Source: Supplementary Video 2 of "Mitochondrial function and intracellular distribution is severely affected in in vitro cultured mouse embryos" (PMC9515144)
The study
The authors compare mouse embryos (F1 C57Bl10 x CBA/H) grown from the zygote in culture (IVC: KSOM medium with amino acids and BSA, under oil, 5% CO2 in air, 37.5 °C) with embryos that developed in the mother and were flushed out (IN VIVO), and look at their mitochondria.

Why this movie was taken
It is the time-lapse of live cells in an IVC blastocyst (about E3.5); a companion movie films IN VIVO blastocysts. Confocal microscopy, one panel, part of the embryo in view. Green is most likely MitoTracker Green (mitochondria) and blue Hoechst (DNA, nuclei); the paper gives these dyes for its mitochondrial staining but does not restate them for the movie. 60 frames. The paper mentions 15-min recordings, but the frame interval and length of this file are not stated. No clock or scale bar is visible in the first and last frames.

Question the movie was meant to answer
What do the mitochondria in the cells of a cultured blastocyst look like, and how, if at all, do they change in shape or position over the recording?

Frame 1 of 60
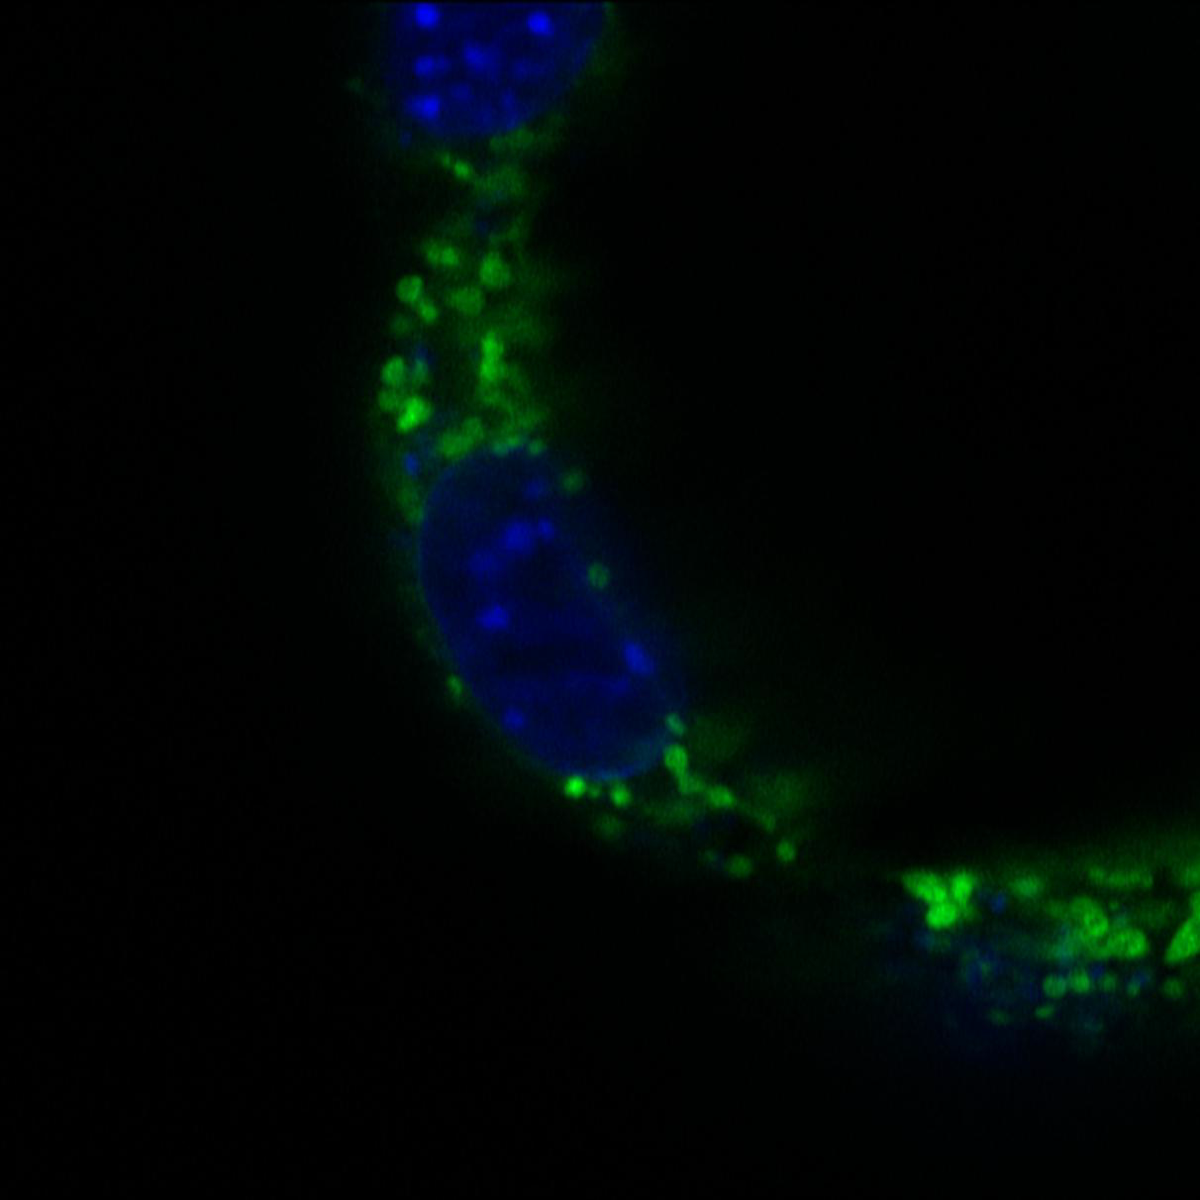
These are probably mural trophectoderm cells, the thin epithelium that encloses the blastocyst's fluid-filled cavity. Two interphase nuclei, their Hoechst-bright chromocentres marking clustered pericentromeric heterochromatin, lie along a narrow curved band of cytoplasm beside a large unlabelled space, most likely the blastocoel. In other work, trophectoderm pumps sodium through basolateral Na+/K+-ATPase and water follows to expand the cavity, while tight junctions seal it in. That pumping costs ATP, much of it from mitochondria that become more elongated and cristae-rich as the embryo leaves cleavage stages. The experiment asks what form and mobility these organelles have after development in culture.

At the start, the presumed MitoTracker Green label shows mostly separate, rounded mitochondria rather than an extended network. They crowd the cytoplasm between the nuclei and cluster in the neighbouring cell, but only a few sit along the flanks of the central nucleus, where it probably leaves little room. Some have dimmer centres, and a short chain at one nuclear end could be a single elongated organelle or several touching ones. Roundness could reflect immaturity, a fission-biased balance or swelling from culture or imaging stress; one frame cannot separate these. Small Hoechst-channel puncta in the cytoplasm could be mitochondrial DNA or dye-loaded vesicles.

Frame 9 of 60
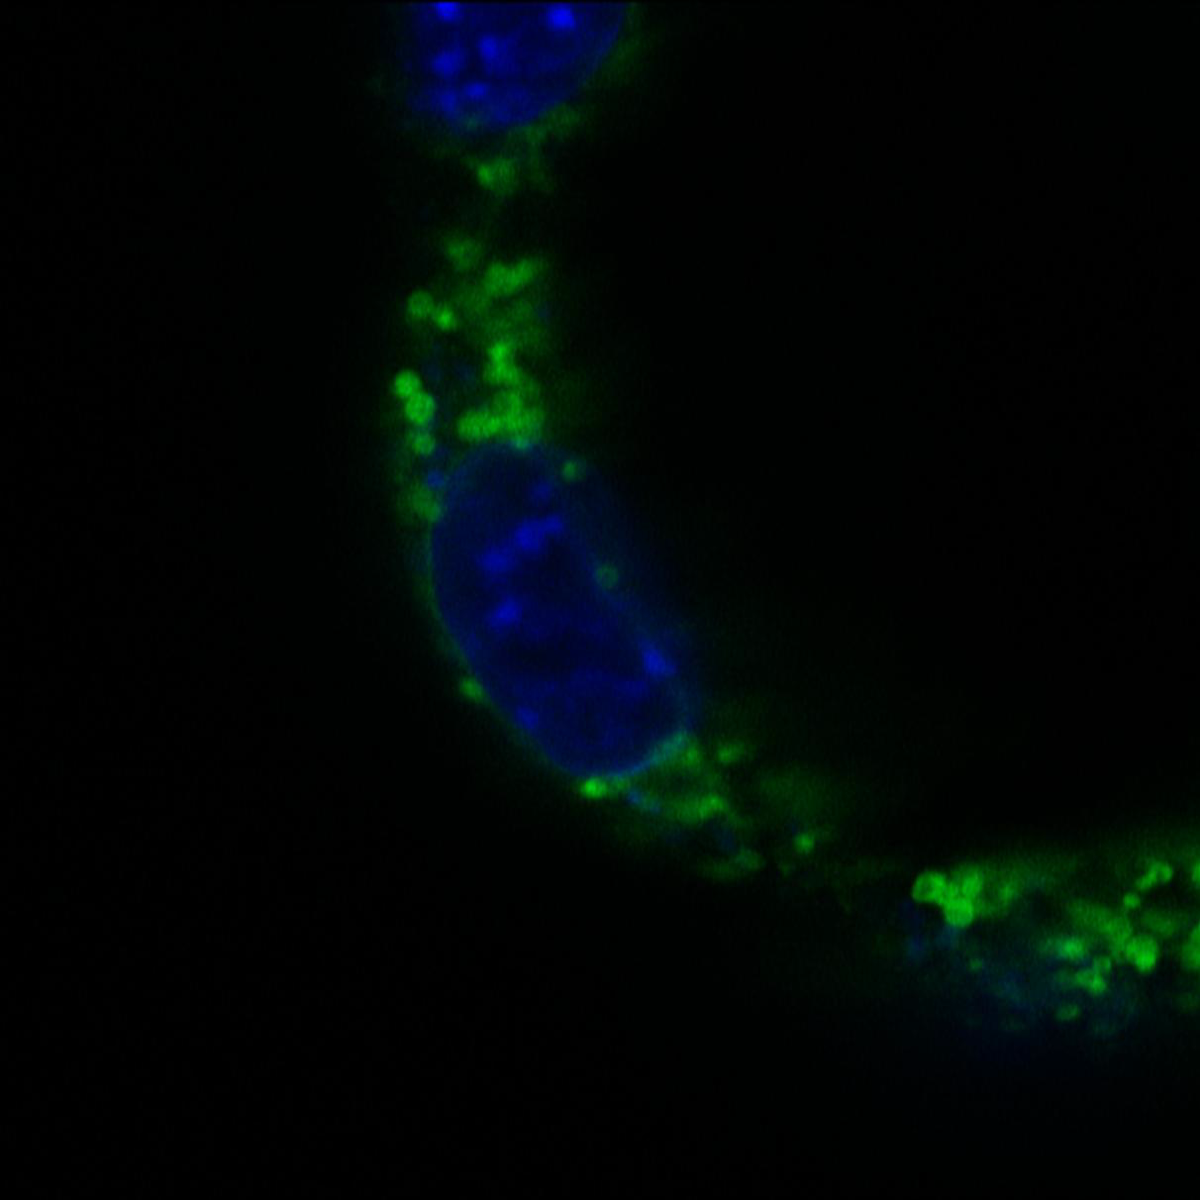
The mitochondria are jostling locally while keeping their rounded form; nothing here suggests sustained transport along the cell. The nuclei and cytoplasm shift together slightly, so I judge movement relative to the nucleus. An outer pair of mitochondria and the few on the nuclear flanks mostly keep their places, whereas those at the pole facing the other nucleus pack into a denser band against the envelope. Between the nuclei, a round mitochondrion and a neighbour come to look like one elongated body at the end of the interval. This could be contact, overlap or the start of fusion, and without matrix mixing the label cannot say which.

At the opposite nuclear pole, the chain seen at the start briefly looks more thread-like, then gives way to scattered, dimmer bodies. Touching organelles separating, fission or a move out of the thin optical section would all fit. Dim-centred mitochondria persist on the nuclear flank and in the neighbouring cell, so that form is not momentary. Both nuclei remain in interphase, so division is not driving the rearrangement.

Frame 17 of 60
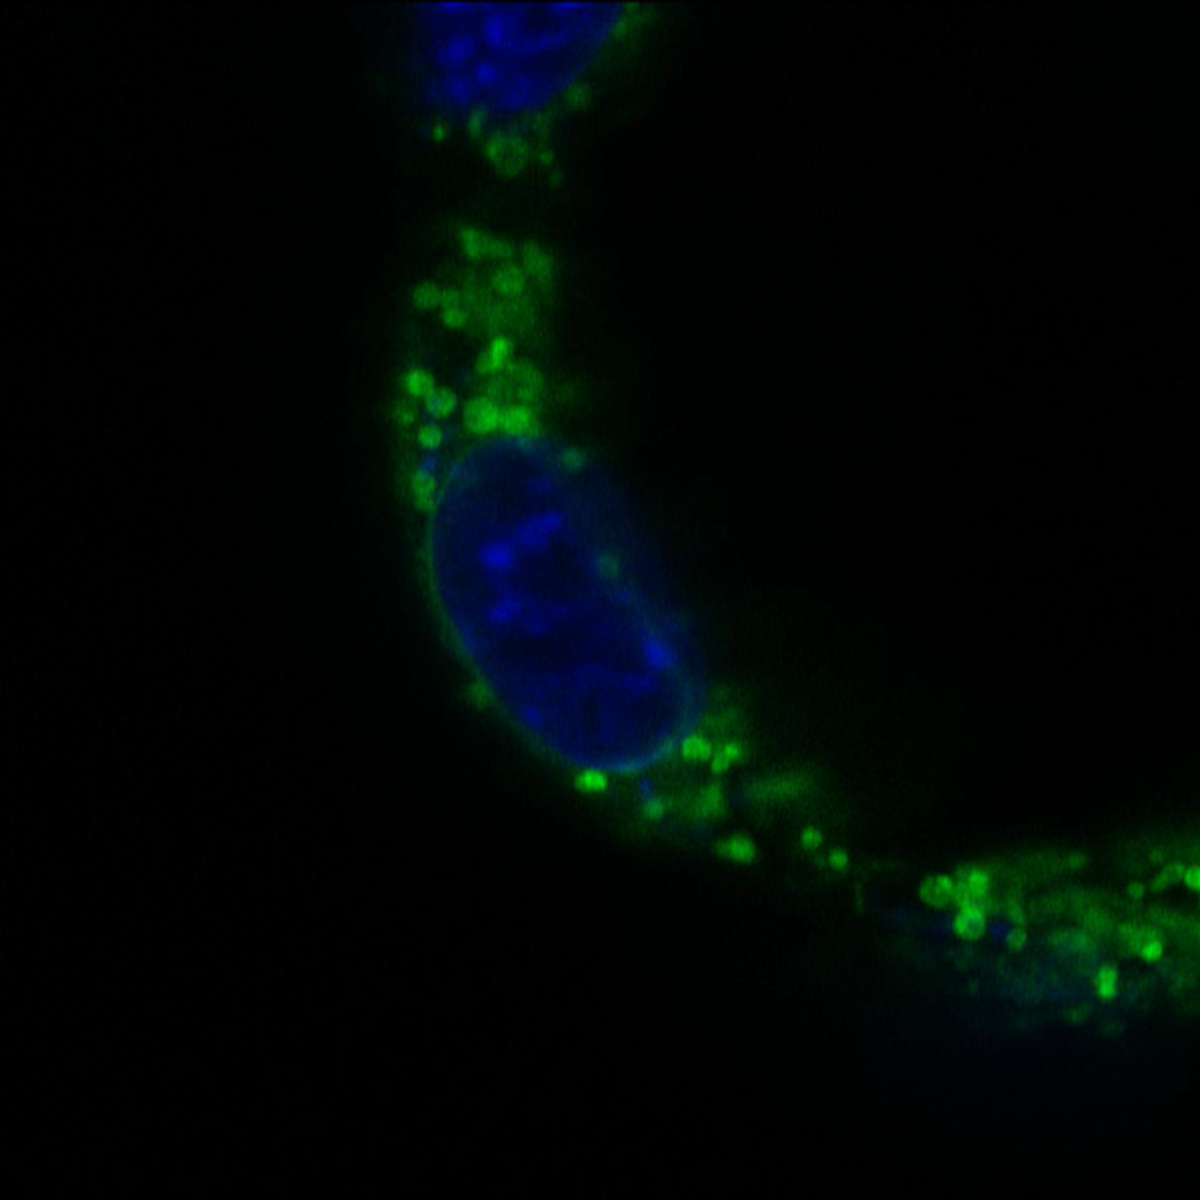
The mitochondria remain predominantly round while changing contacts and spacing, so this interval favours jostling of separate organelles over network building. The elongated body between the nuclei again looks like separate round bodies, weakening the fusion reading. The band against the nuclear envelope likewise resolves into two large spheres, and the outer pair loosens. Some of this could reflect a slight focus change.

In the thin cytoplasm toward the neighbouring cell, a second mitochondrion appears farther out, lies against the resident one a frame later, then draws apart until a clear gap separates them. This order argues against that pair arising by fission and suggests a short excursion, perhaps along a cytoskeletal track or by entering the optical section.

In the neighbouring cell, a narrow stalk extends down beside the cluster with a small round body at its tip, and by the end the stalk is faint while the body remains. A thin tubule tilting out of the section would fit, as would touching organelles coming apart. Dim-centred rounded forms persist, and both nuclei remain in interphase.

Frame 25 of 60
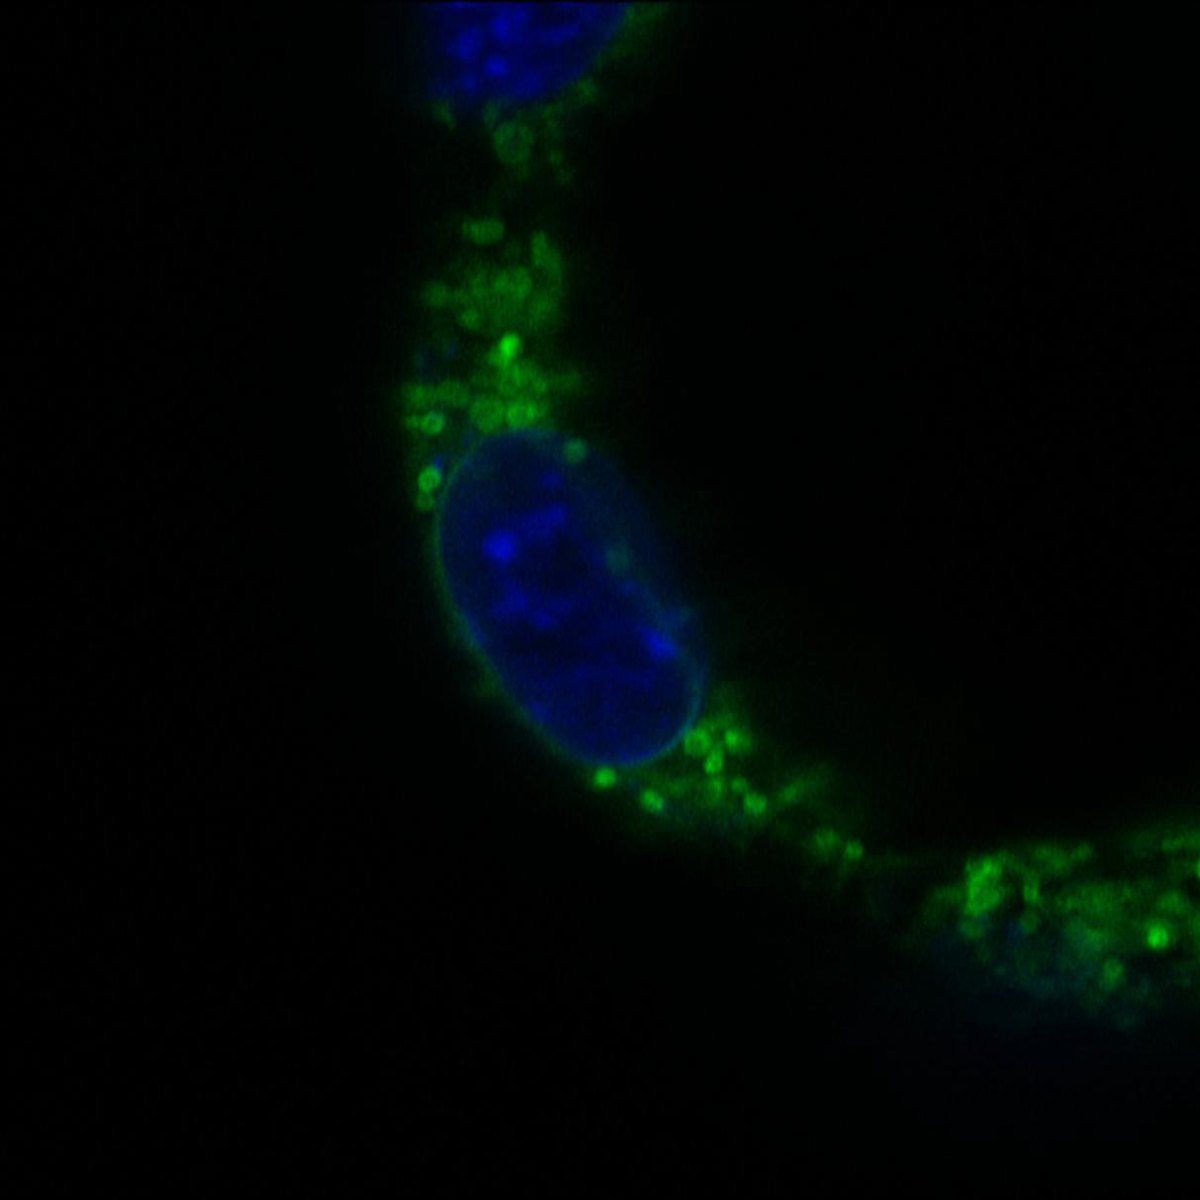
The mitochondria keep trading neighbours without joining into a network. In the thin cytoplasm beyond the central nucleus, a round mitochondrion appears to step by about its own width toward the neighbouring cell, then drifts toward the cavity side, more than the nucleus itself moves. A smaller one is then seen near its former site, touches it and is separate again by the end. Brief contact fits better than completed fusion, although the smaller one could have budded off or come from another depth. The pair farther out closes up, losing nearly a third of its spacing, so these two still move relative to each other.

Between the nuclei, a round mitochondrion overlaps a neighbour and is followed by one smooth oval about twice as long as wide. Fusion, a replacement from another depth or a flattened organelle turning on edge are all possible.

In the neighbouring cell, the large dim-centred spheres fade one after another, leaving a more irregular cluster, while the stalk and the round body at its tip remain. Faint flank mitochondria also fade and chromatin patterns shift slightly, so drift in depth is likelier than spheres remodelling into tubules.

The two large spheres against the nuclear envelope persist, and dim centres remain common around them: the rounded form is durable, not a passing state.

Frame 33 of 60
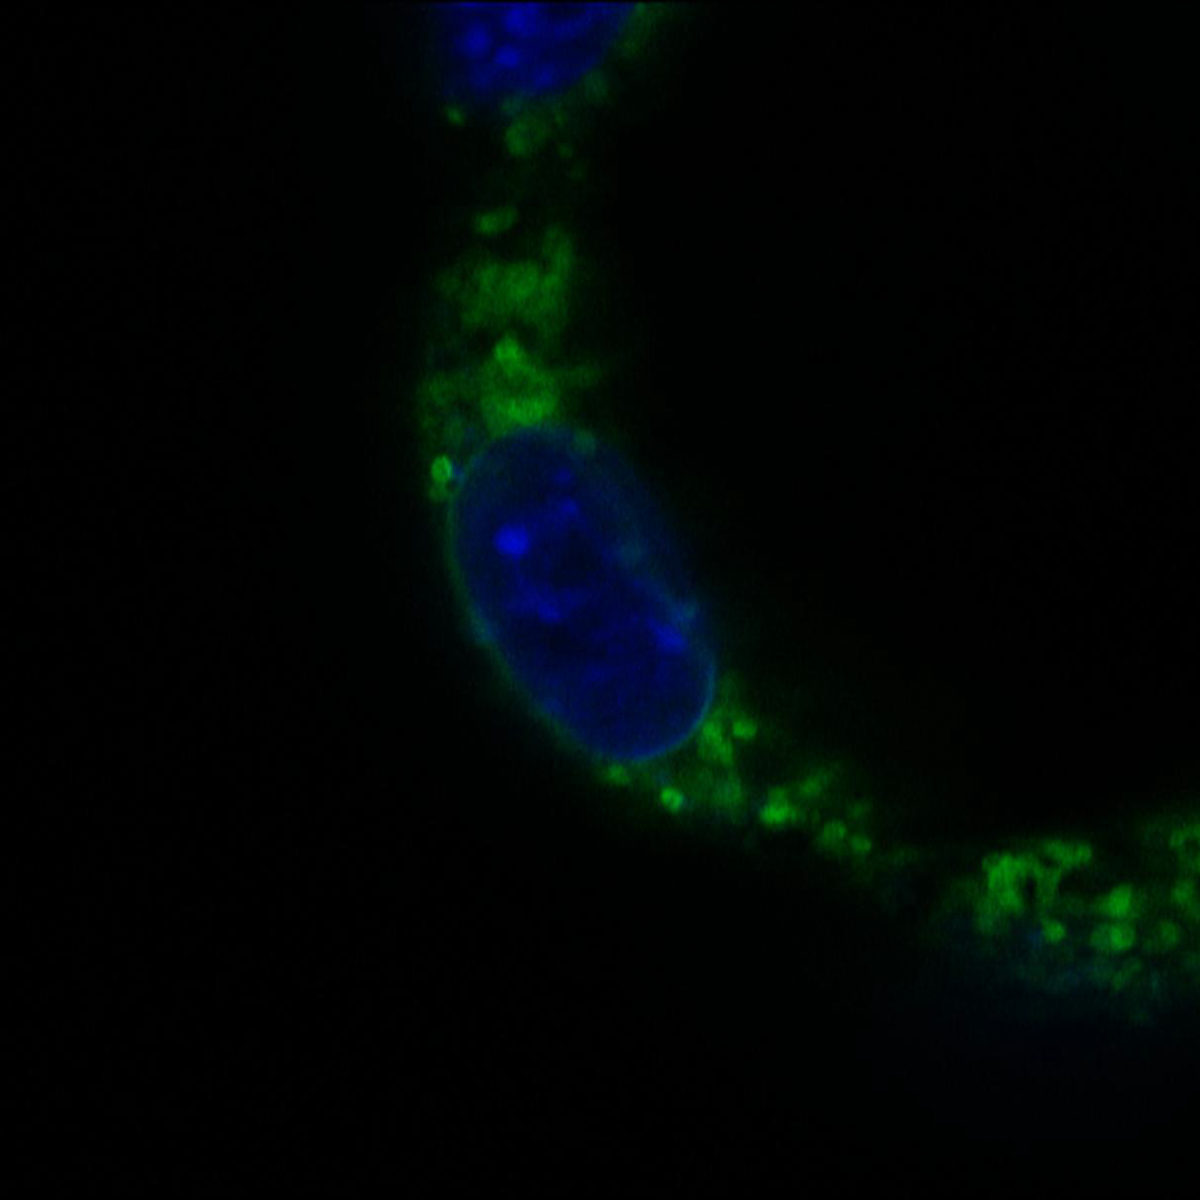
The mitochondria still exchange contacts locally without building a lasting network. In the thin cytoplasm beyond the central nucleus, the round mitochondrion that had shifted toward the cavity brightens, then forms a wider body with a neighbour late in the interval, perhaps through contact or early fusion. The pair farther out now keeps its spacing, so those two are probably held in place or simply move with the cell. The oval mitochondrion between the nuclei stays elongated.

In the neighbouring cell, the stalk becomes more distinct as the inner limb of an arch, with the irregular cluster as the other limb and an unlabelled gap between them. The arch briefly curls almost shut and reopens, beside several large rounded bodies, and a round body usually remains near the stalk's tip. The gap could be a vesicle or lipid droplet. The strand has now lasted through many frames, so a thin, branched mitochondrion is plausible, although a row of touching ones still fits.

At the pole facing the other nucleus, the two large spheres blur into a patch and nearby outer mitochondria fade; changing chromocentre outlines favour drift in depth. The remaining outer mitochondrion keeps its dim centre. Both nuclei stay in interphase.

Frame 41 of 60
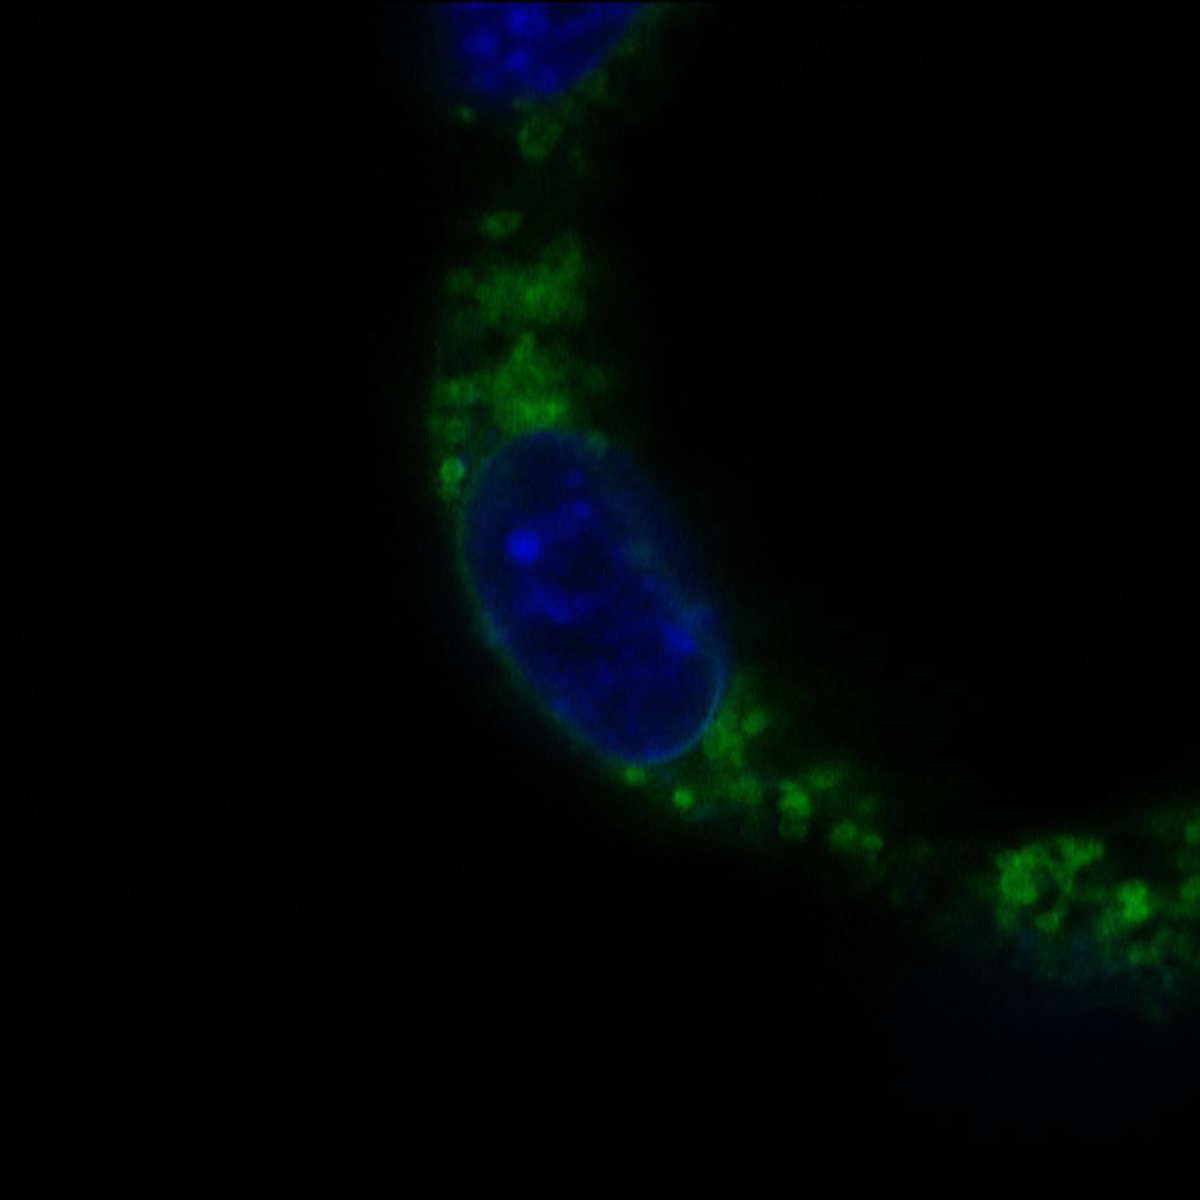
The mitochondria remain separate and mostly rounded, and little moves once the slight shared shift of cell and nuclei is discounted. In the thin cytoplasm beyond the central nucleus, the wider body first compacts, then resolves into a brighter mitochondrion with a dimmer, dim-centred one on its outer side. The possible early fusion I raised there now looks more like contact or overlap. The pair farther out keeps its spacing.

The neighbouring cell's arch persists. Its inner limb stays a narrow strand that forks at the cavity side and ends in a round body, which brightens mid-interval; late on, the strand just above that body becomes faint. This durability makes a chance alignment less likely, but a branched mitochondrion and a stable row of touching ones both still fit.

Beside the upper nucleus, a large mitochondrion shows a clear dim centre. The outer mitochondrion near the central nucleus also keeps its own, with a Hoechst-channel punctum staying at its inner edge. The punctum could be a nucleoid or an adjoining dye-loaded vesicle. A dim centre could mean swelling or an internal vacuole, but this movie cannot establish its cause. In electron microscopy of mouse embryos made by IVF and cultured in 20% oxygen, vacuolated mitochondria were more abundant than in embryos from the mother (PMC7277391). Both nuclei remain in interphase.

